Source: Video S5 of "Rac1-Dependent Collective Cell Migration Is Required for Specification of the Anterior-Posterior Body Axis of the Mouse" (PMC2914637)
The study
The authors image the visceral endoderm, the epithelium covering the early mouse embryo, in wild-type embryos and in mutants lacking the small GTPase Rac1. They study the behaviour of anterior visceral endoderm (AVE) cells, a group first found at the distal tip of the embryo.

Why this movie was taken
It is a single-cell detail from Video S1, a live wild-type embryo dissected at about e5.6 and cultured. The tracked cell was initially at the distal end of the embryo. Green is the Hex-GFP transgene, which marks AVE cells. Images are individual confocal sections, not projections; frames were aligned on the centre of the cell body, so displacement across the field is not a direct measure of movement. Left: GFP alone; right: the same image with the tracked cell pseudocoloured and outlined in magenta. The embryonic/extra-embryonic border lies towards the top right. The printed clock (h:min) runs from 0:00 to 3:50; Video S1 was taken every 10 min, but this file has about 10 frames, so their spacing is unsure. No scale bar is visible.

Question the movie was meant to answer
What shape does this cell have over time, and does it form any projections, and if so where on the cell?

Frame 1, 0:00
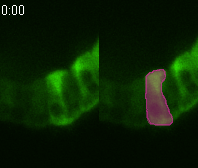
The visceral endoderm is a single-layered epithelium wrapped around the epiblast, with its apical surface facing outward and its basal surface resting on the basement membrane next to the epiblast. At about this stage, Hex-expressing AVE cells move from the distal tip toward the embryonic/extra-embryonic border on the future anterior side. There they secrete Nodal and Wnt antagonists that help set the anterior-posterior axis. An epithelial cell must do this while staying attached to its neighbours, so the movie asks whether it extends protrusions and from which surface. Rac1 is a plausible driver because it promotes branched actin assembly through WAVE and Arp2/3 in many cells, but this wild-type movie cannot test that alone.

The tracked cell starts as a tall column spanning the epithelium, about two and a half times as long as wide, with its apical end at the outer edge of the distal tip. Hex-GFP is concentrated in a broad basal wedge, while a GFP-poor oval sits near the apical end. Unfused GFP normally enters nuclei, and visceral endoderm is known for large apical endocytic vacuoles (PMC9365772), so the oval is more likely a vacuole and the bright basal mass may contain the nucleus. The basal end has a short lip toward the border, but no long projection is visible in this section. A dim neighbour, either a weakly Hex-expressing AVE cell or another visceral endoderm cell, separates it from strongly Hex-GFP-positive cells nearer the border. One frame cannot show whether the lip is active protrusion or simply packing against neighbours.

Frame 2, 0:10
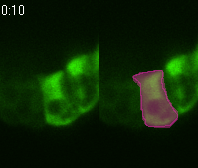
The tracked cell broadens within ten minutes while still spanning the epithelium, as expected if it changes shape without leaving the layer. Its Hex-GFP-rich basal half is wider by about a third, mostly on the side away from the border, while its apical end reaches further toward the border beside a narrower dim territory. The cell therefore remodels along its whole height rather than at one leading edge. Contraction or relaxation of its own cortex could do this, but so could squeezing by neighbours or a different section through a tilted cell.

The basal corner facing the border is still slightly pointed, a little less proud of the flank than before, so it gives no evidence of either advance or clear withdrawal. The authors' outline adds a pointed basal extension on the opposite side, but Hex-GFP there is no brighter than in the dim neighbouring tissue, so I would not count it as a protrusion.

The apical GFP-poor compartment is rounder, which fits a vacuole held within the cytoplasm. No long projection is evident yet.

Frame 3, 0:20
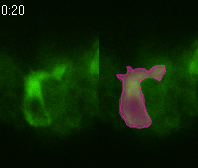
The tracked cell now sends a long basal projection toward the embryonic/extra-embryonic border while its body still spans the epithelium. The projection, about as long as the body is wide, runs beneath the basal side of the dim neighbouring territory and ends in a broad tip beyond a thin neck. This would let the cell reach forward along the basement membrane without breaking its apical attachments, much as "cryptic" lamellipodia reach under neighbours in other epithelia. Branched actin assembly probably drives it, though Hex-GFP shows only where the cytoplasm goes.

Two small basal spikes point elsewhere, so protrusion is not confined to the front, but the largest extension is border-directed. The body is narrower and the apical GFP-poor compartment more elongated, perhaps because the cell is stretching. However, the strongly labelled adjacent neighbour has largely left this section, so the focal plane may have shifted; the projection could have existed out of plane earlier, and its tip could belong to a neighbour.

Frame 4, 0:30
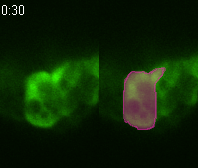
The tracked cell keeps its basal projection toward the border, and the reach of that projection has barely changed: its Hex-GFP still fades out at about the same distance from the cell as at 0:20. The cell is probably holding an anchored extension here rather than advancing or withdrawing it. The small spikes pointing elsewhere are no longer outlined, leaving the border-directed one, so protrusion looks more polarised.

The authors' outline makes the body much broader, so the projection looks like a short spike. The added border-side flank is no brighter than the dim neighbour just beyond it, with no boundary between them. It is probably that neighbour, or a different section through a tilted cell, rather than cytoplasm filling in behind the projection. Labelled neighbours have also reappeared toward the border, suggesting that focus or tissue position shifted.

A notch in the basal edge sets off the spike's bright base from the body. Behind it, Hex-GFP stays about twice as bright as in the dim flank, which favours one continuous cell but does not exclude a labelled neighbour pressed against it.

A second, smaller GFP-poor compartment beside the first favours apical vacuoles over a single nucleus.

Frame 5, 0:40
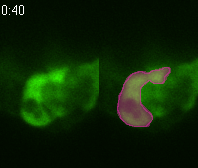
The tracked cell now wraps around its dim neighbour as a crescent, reaching toward the border with a basal projection while its body and apical end stay in the epithelium. The projection's far part is slightly broader and still bright beyond a neck, but its tip has not clearly advanced, so this looks like an extension being held and filled rather than lengthened. More of it may also simply lie in this section.

Hex-GFP-rich cytoplasm joins body and projection about as strongly as at 0:30: in both frames the neck is about three quarters as bright as the projection and well above the dim flank. The smoother basal edge makes the link look new, but the signal does not. A link of similar relative strength since 0:20 favours the projection belonging to this cell, although two labelled cells pressed together could look the same at this resolution.

The dim flank is now assigned to the neighbour, which leaves the cell apparently extending beneath that neighbour's basal side.

The two apical GFP-poor compartments are harder to separate, consistent with vacuole fusion or a shifted section. In yolk-sac visceral endoderm, fusion of late endosomes finishes within a minute (PMC11498936), too fast to catch at this interval.

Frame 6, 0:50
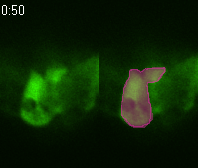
The tracked cell keeps its apical end in the epithelium and, by the authors' outline, still sends a basal projection toward the border, but the link between the two has thinned or left this section. Hex-GFP in the neck now stands only slightly above the dim flank, whereas at 0:40 it lay about halfway between flank and projection. The basal end of the body has become pointed beside this cleft. The projection's tip has hardly moved since 0:20, about half an hour, so the cell is probably holding its reach rather than extending. Tension could narrow the neck of an anchored projection, but a slight tilt would look the same.

Ownership is least secure in this frame. The bright patch also tapers into the dim territory, so it could be that neighbour's basal end. In the companion projection of the whole embryo, the rear of a strongly labelled leading cell lies close to this spot and is another candidate.

A GFP-containing strand again separates two apical GFP-poor compartments, favouring closely packed vacuoles seen at varying depths over lasting fusion.

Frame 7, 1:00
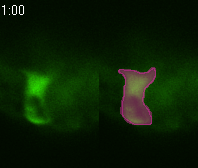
The tracked cell now has a broad, flared basal end in place of the long projection, while a narrower waist still connects it to its apical end. By the authors' outline, one short horn points toward the border and a fine spike points away from it, so basal protrusion is less polarised here than at 0:30. The flare could reflect the cell spreading on the basement membrane after retracting its projection and drawing that cytoplasm back.

Retraction is not secure, however. The separate Hex-GFP-rich patch vanished just as labelled neighbours toward the border faded, so this section probably lies at a different depth, and the patch may persist out of plane or have belonged to the neighbour. The border-side horn is also very faint in raw GFP.

The apical GFP-poor space again looks continuous and larger, leaving cytoplasm as a thin apical rim. That fits a large vacuole or several overlapping ones, and a new section would explain the change without fusion.

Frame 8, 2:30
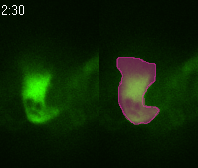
After an unseen 90-minute gap, the tracked cell still spans the epithelium, but its clearest border-directed extension now comes from the apical end. There, a blunt, Hex-GFP-filled foot reaches under the dim neighbour's apical side, beyond the earlier corner. Cytoplasm has therefore entered this region, so border-facing shape change is not confined to the basal surface. It could be actin-driven spreading, but the cell may also be filling space as its neighbour narrows, or the section may cut a tilted cell.

No long basal projection is visible. The authors' outline adds a broad basal cap, but its Hex-GFP is only about a tenth of that in the bright basal mass above background. I would read it as a thin sheet or out-of-focus cytoplasm rather than firm evidence of extension.

Several small GFP-poor compartments replace the large apical space, favouring a changing cluster of vacuoles over the single large one I considered at 1:00. The basal cytoplasm is clearly brighter. Labelled cells also brighten in the companion projection through the embryo's depth, while its background does not, so Hex-GFP has probably accumulated and focus alone is a weaker explanation.

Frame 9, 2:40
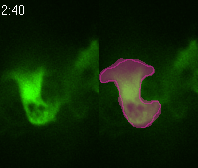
The tracked cell is spreading its basal end in two directions over a slightly narrower body, while its apical end stays in the epithelium. The blunt basal edge of 2:30 now splays into two Hex-GFP-containing horns. The one pointing away from the border reaches further and thins as it goes, so basal protrusion is not strictly border-directed here. Thin actin-driven sheets along the basement membrane would fit, as would neighbours pulling on the cell's edges. The horns make the basal cap I doubted at 2:30 more credible, at least at its sides; its centre is still faint.

The apical foot has thickened and rounded without reaching clearly further toward the border, which suggests cytoplasm filling or repacking against the dim neighbour more than continued extension. Labelled neighbours are also brighter, so a shifted section may contribute to both changes.

Two GFP-poor compartments persist side by side, supporting separate vacuoles.

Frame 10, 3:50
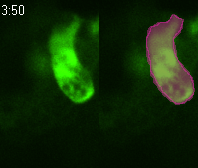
After another unseen gap, of 70 minutes, the tracked cell has become a longer, curved column, about 1.6 times its starting height, with one basal projection, which tapers toward the border. The basal horn that pointed away at 2:40 is gone, and the apical foot has given way to a smooth, rounded apex. Continuous Hex-GFP links the projection to the body, fading steadily toward its tip without a break, so its ownership is clearer than at 0:50. Basal reach toward the border is therefore recurrent but not constant, as expected if actin-driven protrusions form and retract while the cell stays in the epithelium. Neighbours squeezing the column, or a section running more fully along it, could also lengthen it.

The Hex-GFP-rich mass I guessed might hold the nucleus now has two lobes with dimmer cytoplasm between them, so that assignment remains unproven. Small GFP-poor compartments persist apically, supporting a vacuole cluster. The 2:40 apical foot looks transient.

This aligned detail cannot show net migration, but the companion movie of the whole embryo does: the cell's apical end, at the distal edge at 0:00, now lies about one starting cell height from it. The cell has moved off the tip during these shape changes, though passive carriage with the group is not excluded.

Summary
The visceral endoderm is a single-layered epithelium, and AVE cells are known to move through it from the distal tip toward the embryonic/extra-embryonic border. Here one Hex-GFP cell repeatedly reshaped its basal end while its body appeared to keep spanning the layer. It began as a column with a short basal lip (0:00) and broadened by 0:10. By 0:20 it had a long, border-directed basal projection and smaller spikes pointing elsewhere. The projection's tip then held its reach through 0:50, joined to the body by a similar link until 0:40 and a weaker one at 0:50. At 1:00 the basal end was a broad flare. After an unseen gap, the apical end bore a border-directed foot (2:30–2:40), and basal horns pointed both ways at 2:40. After another gap, the cell was a longer, curved column with one continuous basal projection toward the border (3:50). In the companion whole-embryo movie, its apical end had by then moved about one starting cell height from the distal edge. Actin-driven extension and retraction, probably Rac1-dependent, would explain this: a cell from an embryo lacking Rac1 in the visceral endoderm stayed rounder and showed only short, thin, fleeting basal spikes. But actin, Rac1 activity and junctions were not imaged here. Changes of section and pulling by neighbours may also contribute.

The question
The movie answers this partly. The cell is mostly columnar, about two to two and a half times as long as wide in most frames, and it does form projections. The longest are basal and point toward the border. This agrees with other work, which finds that AVE projections arise basally and mostly in the direction of migration (PMC4216468). The 0:20 projection reaches about one body width. Its link to the body is similar in relative strength from 0:20 to 0:40, weakest at 0:50, and a projection is most clearly continuous at 3:50. Projections are neither constant nor strictly polarised: spikes point elsewhere at 0:20, a horn points away from the border at 2:40, and an apical foot appears at 2:30–2:40. The cell moves off the tip over the same hours, but single sections and two long gaps leave projection lifetimes, and whether projections pull the cell, unresolved.

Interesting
1. GFP-poor apical compartments go from one large oval (0:00, 0:20) to several small ones (2:30, 3:50). They are probably vacuoles, which could be remodelled by endocytic traffic as the cell changes shape. A rounded cell from the Rac1-deficient visceral endoderm also contains many such compartments, so having them does not require elongation. I am moderately sure of their identity but not of fusion or splitting, since late endosomes in yolk-sac visceral endoderm fuse in under a minute (PMC11498936). Dextran uptake, LAMP1 and nuclear markers in fast 3D imaging would test this.

2. The projection appears to run beneath the basal side of a dim Hex-GFP neighbour (0:20, 0:40), like cryptic lamellipodia, which other migrating epithelial cells send beneath the cell in front (PMC8784505). This could let the cell find its path before exchanging neighbours. I am moderately sure at best, because the tip might belong to that neighbour or to the rear of a bright leading cell nearby. Mosaic membrane labelling with a basement-membrane marker would settle ownership.

3. The apical foot (2:30–2:40), gone by 3:50, could mean that the apical and basal ends change shape at different times, perhaps during junction remodelling. The shape is clear but its cause is not; passive packing is plausible. Imaging ZO-1 and F-actin in 3D, with laser cuts to neighbouring junctions, would separate these.

